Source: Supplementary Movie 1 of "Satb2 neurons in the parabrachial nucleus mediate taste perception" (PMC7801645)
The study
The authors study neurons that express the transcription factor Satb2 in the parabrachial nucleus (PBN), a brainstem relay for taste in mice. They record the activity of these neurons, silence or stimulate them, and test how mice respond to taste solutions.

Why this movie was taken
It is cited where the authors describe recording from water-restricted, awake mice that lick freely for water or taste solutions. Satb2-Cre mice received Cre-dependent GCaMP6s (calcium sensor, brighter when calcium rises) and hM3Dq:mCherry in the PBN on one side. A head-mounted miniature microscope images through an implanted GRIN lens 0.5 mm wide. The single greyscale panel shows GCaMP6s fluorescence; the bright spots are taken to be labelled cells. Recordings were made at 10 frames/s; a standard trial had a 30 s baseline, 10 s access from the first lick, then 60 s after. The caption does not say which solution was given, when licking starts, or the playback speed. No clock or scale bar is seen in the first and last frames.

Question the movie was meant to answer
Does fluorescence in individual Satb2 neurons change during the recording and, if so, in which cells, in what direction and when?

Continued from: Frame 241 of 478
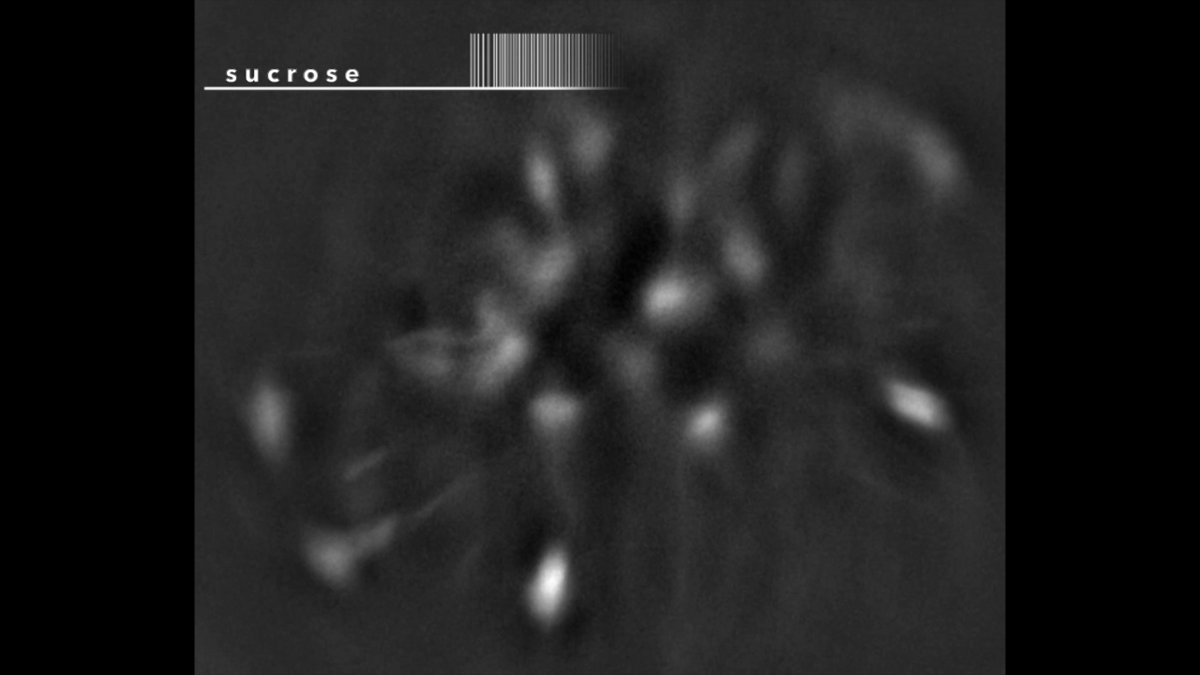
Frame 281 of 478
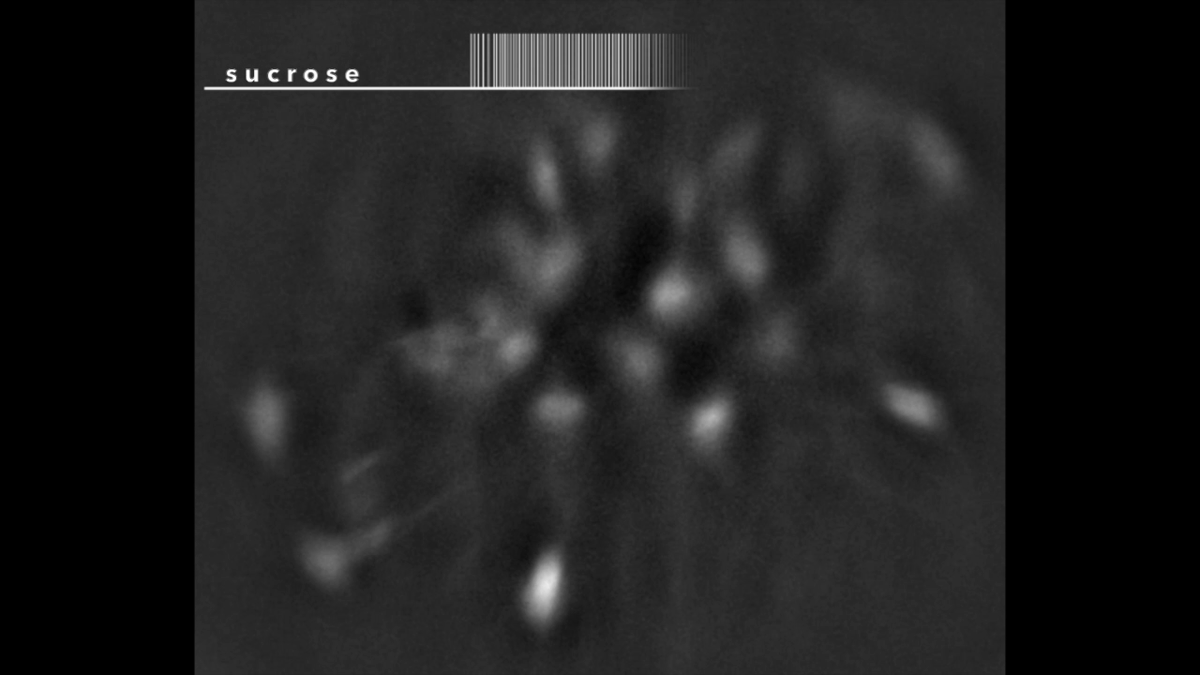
The Satb2 population is still active but most cells drift slowly down while lick ticks keep accumulating. The bottom soma remains the brightest. It and the central soma, slender soma, cell below the centre on the clustered side and curved edge band lose some signal, and the far outlying soma does so late. Calcium entry in these cells is probably slightly below clearance, as firing adapts or synaptic drive weakens despite continued licking. Lick number alone therefore does not set the calcium level, although bleaching or slow focal drift could contribute to a shared decline.

Two faint somata near the first leader do the opposite. They keep brightening in the first third of the interval, while the tissue is almost still, and then stay well above their earlier level. These are probably late responders, with weaker or slower input than their neighbours. The first leader meanwhile holds its signal and the upper soma beside the centre regains a little.

The last step looks different: outlying somata slip one way, central ones the other, and the inner clustered cell abruptly shrinks to a compact spot. This repeats the baseline tilt and is better explained by motion than by firing.

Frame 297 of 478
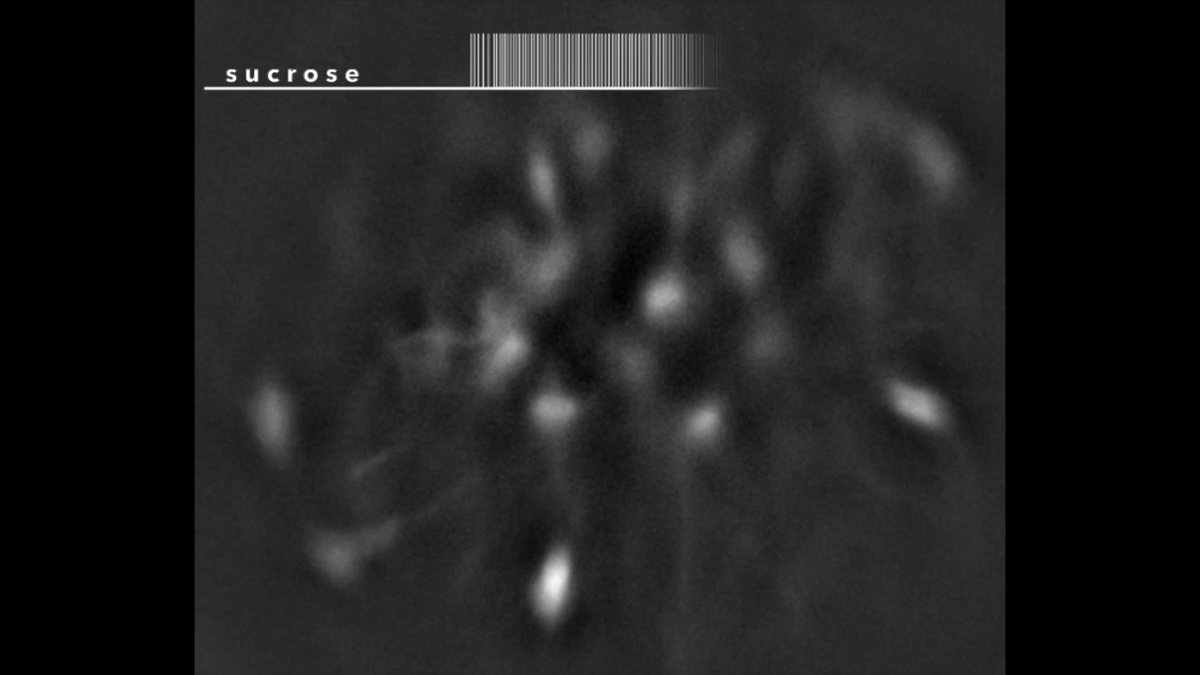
The Satb2 neurons remain active as sucrose licking continues, but their downward drift has paused. The bottom soma stays the brightest, the far outlying soma keeps or regains its signal, and the central soma holds. Calcium entry in these cells probably roughly balances clearance, so ongoing drive still sustains them. This pause also means bleaching, which would not recover, is not enough to explain the earlier decline.

The brainstem rocks again: outlying somata move one way and central ones the other, with a reversal midway. Across that cycle the inner clustered cell blurs, then brightens and spreads toward its neighbour, and the cell below the centre on the clustered side sharpens. Much of this is refocusing, but by the end the tissue is back close to where it was before the tilt, and there most of the late responders are no dimmer than they were. The first leader, however, is clearly lower at that matching position, and the faint soma toward the centre also starts to fade, so their loss is probably a real fall in calcium rather than motion alone. No new responder appears.

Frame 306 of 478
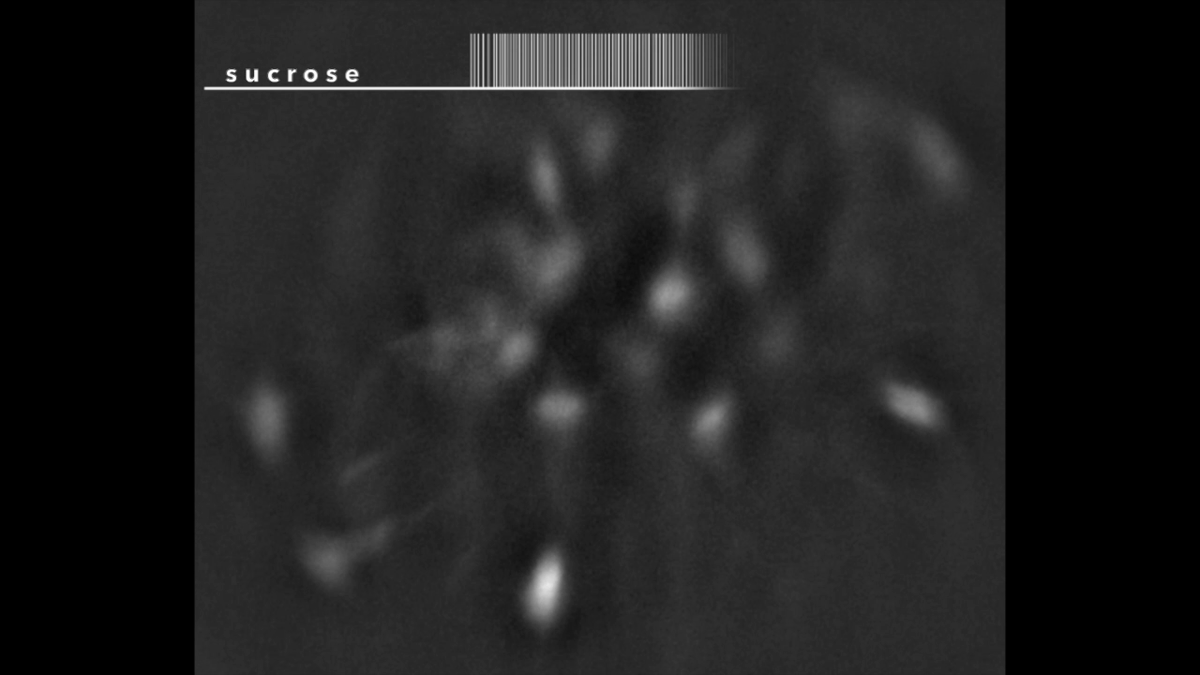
The Satb2 population stays active during continued sucrose licking, but its calcium is slipping down again. The brainstem rocks through about one and a half tilt cycles, which allows cells to be compared at matching positions. When the tissue returns to its starting position midway, the bottom soma, the cell below the centre and the inner clustered cell are already slightly dimmer. They are dimmer again by the end than at the previous tilt in the same direction, and the far outlying soma also ends lower. Simple back-and-forth motion should not leave that deficit, so the recent pause was brief. Firing or its synaptic drive is probably weakening, although slow focal drift or bleaching could still contribute.

The clustered cell again tracks the tilt, elongating and brightening at one extreme and shrinking at the other, which confirms its earlier gain was mainly refocusing. The rocking may come from licking or breathing, but the unknown playback speed prevents a test. No cell newly responds.

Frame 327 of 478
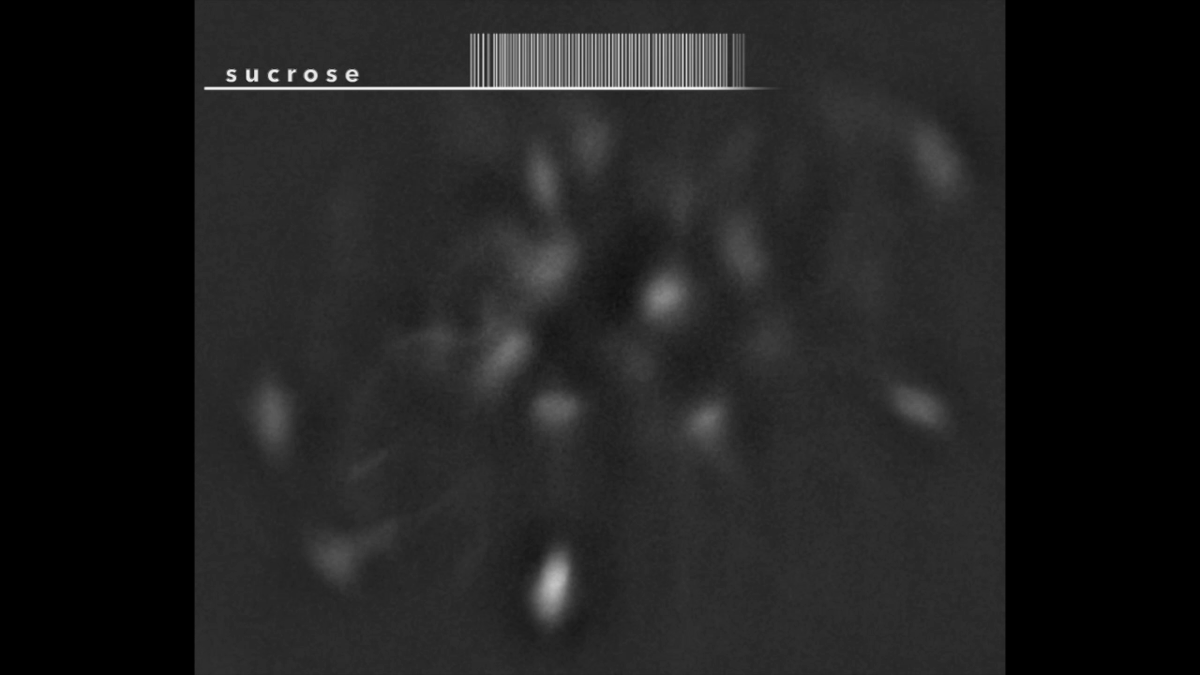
The Satb2 population is losing calcium faster as the lick bout breaks up and ends. A gap now interrupts the dense ticks, only a few more follow, and then the trace runs on without them. The far outlying soma falls most clearly, and the central soma, cell below the centre, first leader, upper somata and fine processes all fade gradually. The bottom soma dims too but remains the brightest. With fewer licks, taste and mouth-related drive probably weakens, leaving pumps and buffers to clear calcium faster than firing restores it. GCaMP6s lags this process, so remaining glow need not mean continued firing.

The inner clustered cell elongates with the tilt early and again at the end. At these matching positions most cells are dimmer the second time, so motion alone does not explain the loss. Its coincidence with reduced licking favours falling input over bleaching or slow focal drift, although decline had already begun. It remains unclear whether access ended or the mouse stopped by itself.

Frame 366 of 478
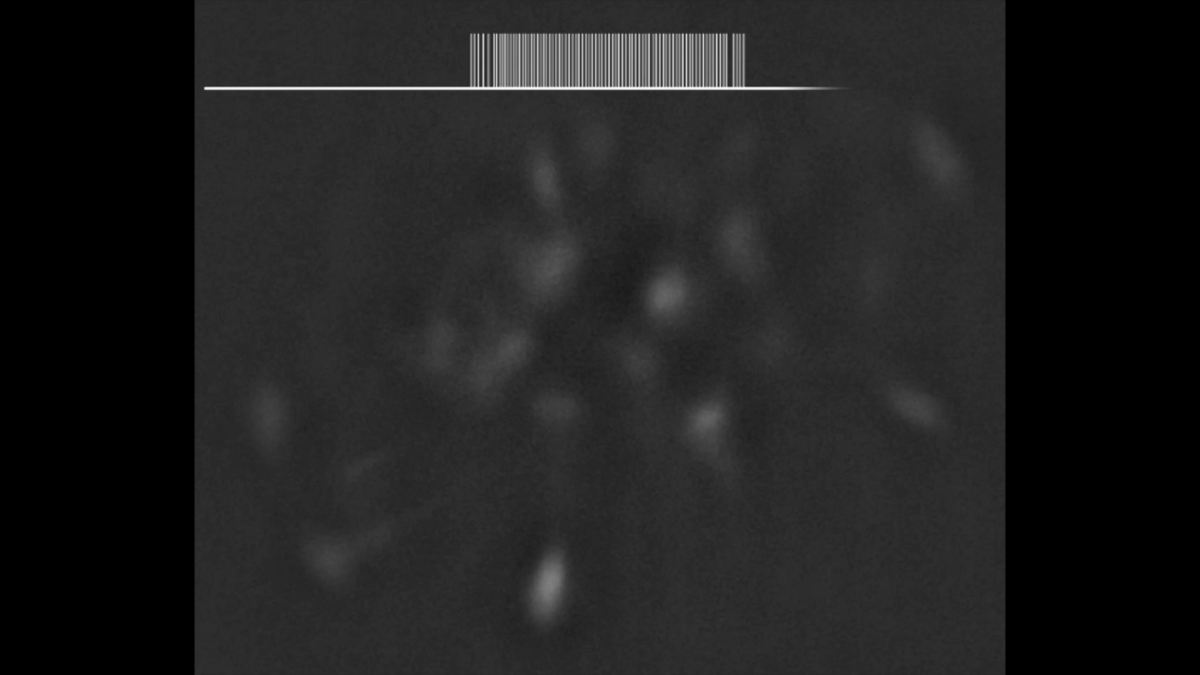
Most Satb2 neurons are returning toward baseline after sucrose drive has ended, but a few of the early responders first rebound. The sucrose label disappears early in the interval and no further lick ticks are added, which suggests that access closed rather than that the mouse merely paused. The bottom and central somata dim steadily, both outlying lateral somata fade, and the cell below the centre on the clustered side nearly sinks into the background. With little input left, pumps and buffers probably remove calcium faster than firing restores it. If the lick bout filled the standard 10 s access, this interval lasts about 2.5 s, which suits GCaMP6s decay and is too fast for ordinary bleaching.

The first leader instead brightens within about ten frames, its signal above rest growing by roughly half, and then falls again. The elongated upper soma rises with it, and the outer clustered cell and the faint soma beside the centre follow slightly later and more weakly. Tilt does not explain this, because at matching tissue positions before, during and after, the first leader is dim, bright and dim again. A brief burst of firing as access ends is the likely cause, perhaps an offset response, release from inhibition, or a taste or mouth event not shown by the ticks. The upper soma beside the centre shows no such rebound.

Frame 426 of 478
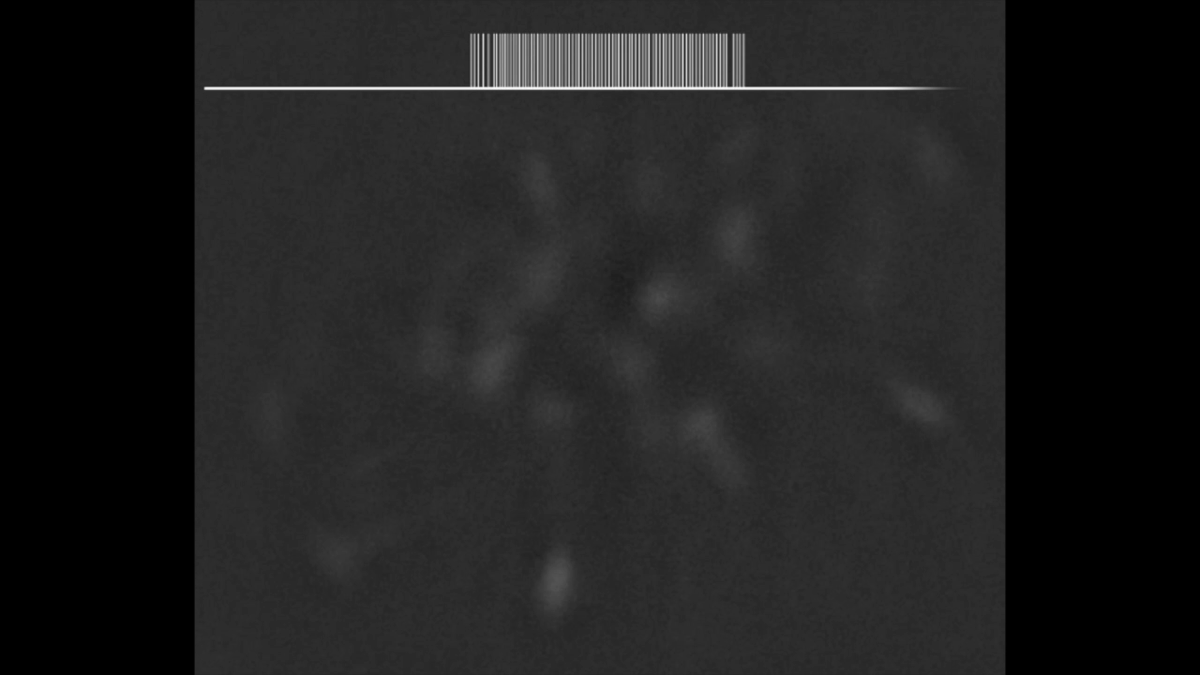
The Satb2 neurons keep clearing calcium after the sucrose bout, and the population is approaching its resting glow with no further lick ticks. The bottom soma and the central soma fade most over the early part of the interval, then more slowly. This slowing is expected if pumps and buffers remove calcium in proportion to what remains while synaptic drive is absent. By the lick-based estimate used before, about 4 s pass. The first leader, which had lingered, now fades too, so any residual firing there was probably brief.

The endpoints differ between cells. The outlying soma on the clustered side and the fine process beside the lowest outlying cell nearly disappear, whereas the lateral soma opposite changes little, perhaps because it is already near its resting level or fires tonically. Tilt recurs: the clustered cells blur early, then the inner one becomes compact again, and the first leader's tail shifts into view. That regained contrast is better explained by focus than by renewed calcium entry, and no neuron shows a convincing new transient.

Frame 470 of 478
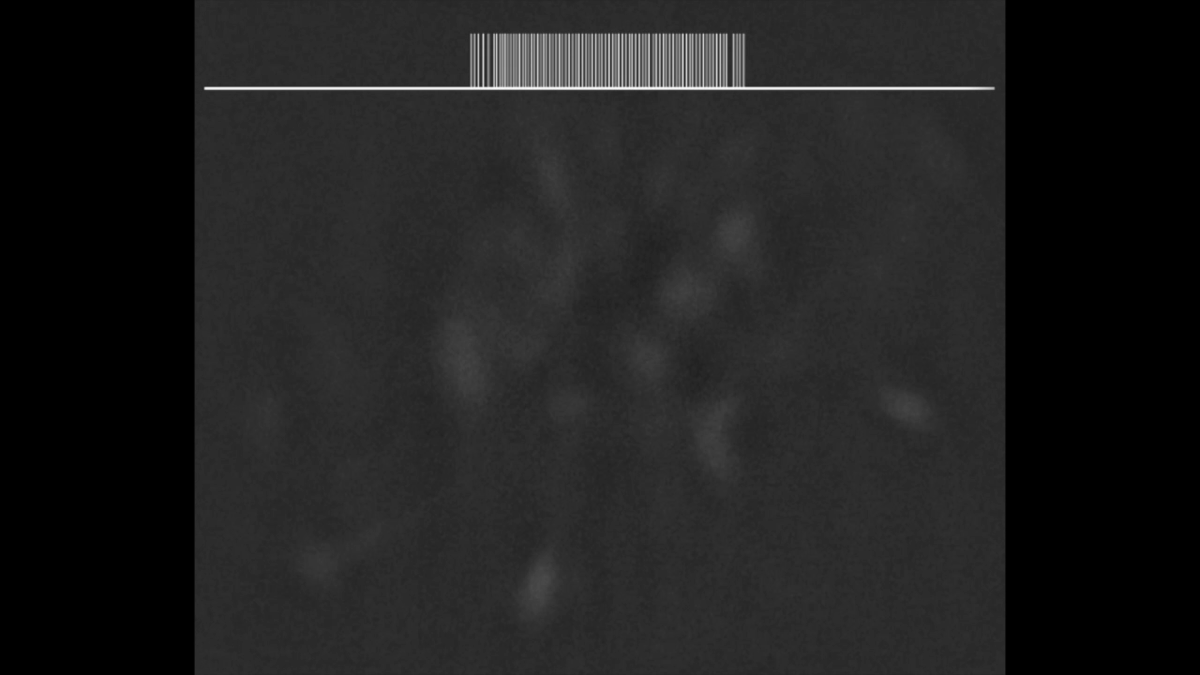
The Satb2 neurons have largely settled to dim, resting-like fluorescence, with no further lick ticks and no convincing new calcium transient. The bottom soma, first leader and central soma lose a little more signal, so the fast part of calcium clearance is probably over. If the lick bout lasted the standard 10 s, the trace ends only about 9 s after it, too early to exclude slower recovery or late responses.

What remains is mostly tissue motion. The outlying somata slip one way and the central ones the other, with a partial reversal midway. The inner clustered cell smears out, partly re-forms and smears again, while its outer neighbour ends as a distinct elongated spot. This exchange resembles the baseline tilt, so it is not evidence of firing.

Across the trial, the clearest calcium changes were increases during sucrose licking, early and fading in some cells, later and sustained in others. Without a water trial, they cannot be assigned specifically to sweetness.

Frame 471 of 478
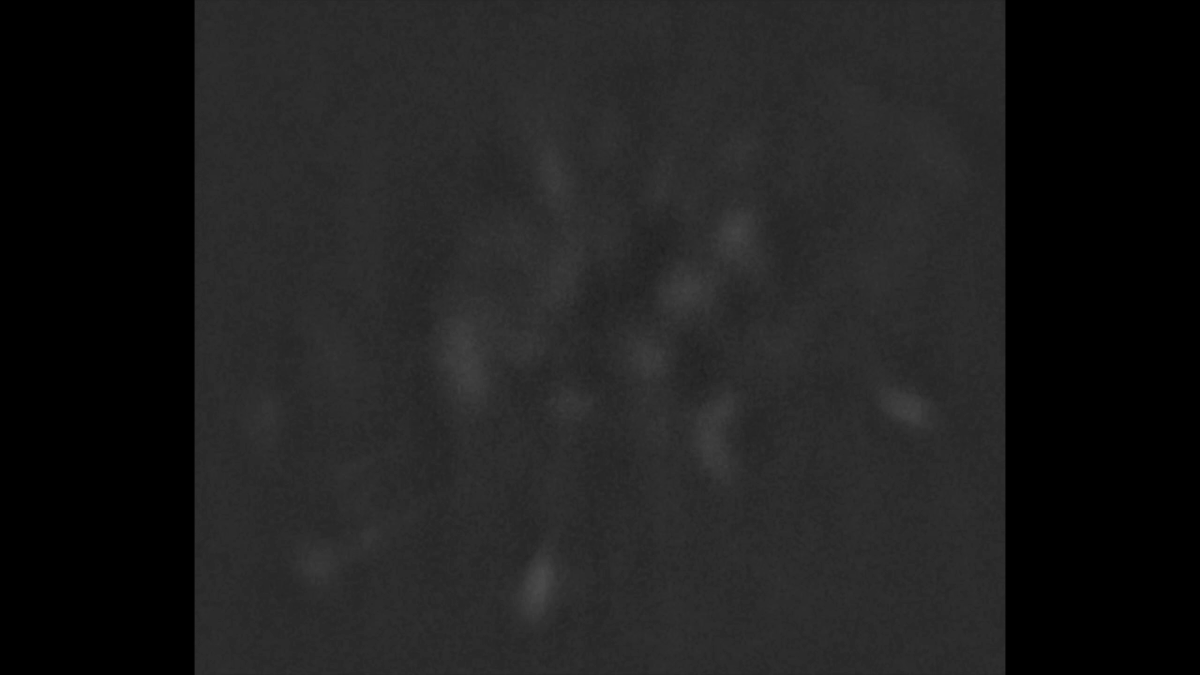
The Satb2 neurons do not visibly change their calcium state in this single step. The bottom soma, the central soma, the clustered cells and the outlying somata keep nearly the same dim fluorescence and positions. The small differences, such as the flatter faint soma near the centre and the slightly altered fine processes, are no larger than the earlier flicker and tilt, so none is evidence of firing.

The lick trace has run its full length and is now removed, which marks the end of the displayed record rather than a change in the mouse's behaviour. Because the neurons stay continuous across its removal, there is no sign of a jump to another trial. They probably remain near rest, with low calcium entry balanced by clearance, but from here on any new fluctuation can no longer be matched to licking.

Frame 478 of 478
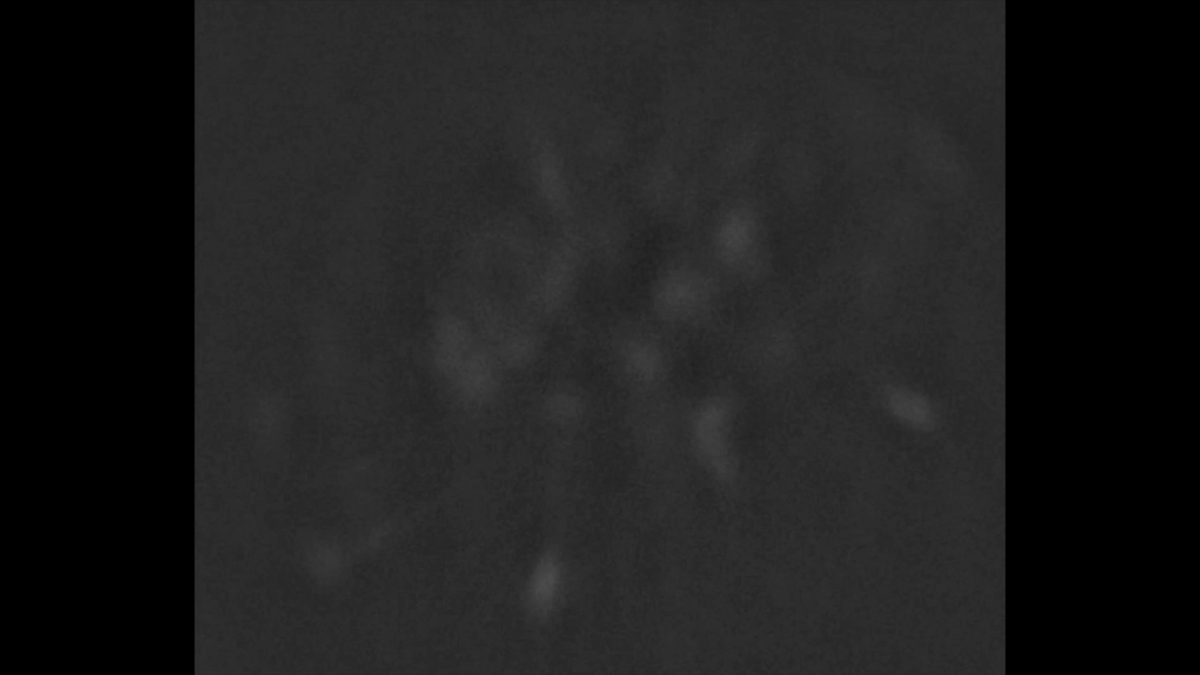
The Satb2 neurons end the recording close to rest, with no new calcium transient. The bottom soma, the lateral soma and the clustered cells hold nearly the same dim fluorescence, so calcium entry and clearance probably remain in balance, although GCaMP6s would not resolve sparse spikes here.

Only the tissue moves. The outlying somata slip gradually one way while several central ones slide the other, repeating the baseline tilt. As this happens the first leader loses its compact outline and blends with the faint soma beside it, without a clear gain in brightness. That is better explained by changing focus and overlap between cells at different depths than by firing.

The motion continues after the bout has ended, as it did before the bout, so licking is not needed to produce it; breathing or posture may contribute. The contrast also supports the main reading: tilt reshapes cells locally and reversibly, whereas the rise around sucrose licking was larger, outlasted the tilt cycles and faded after licking stopped.

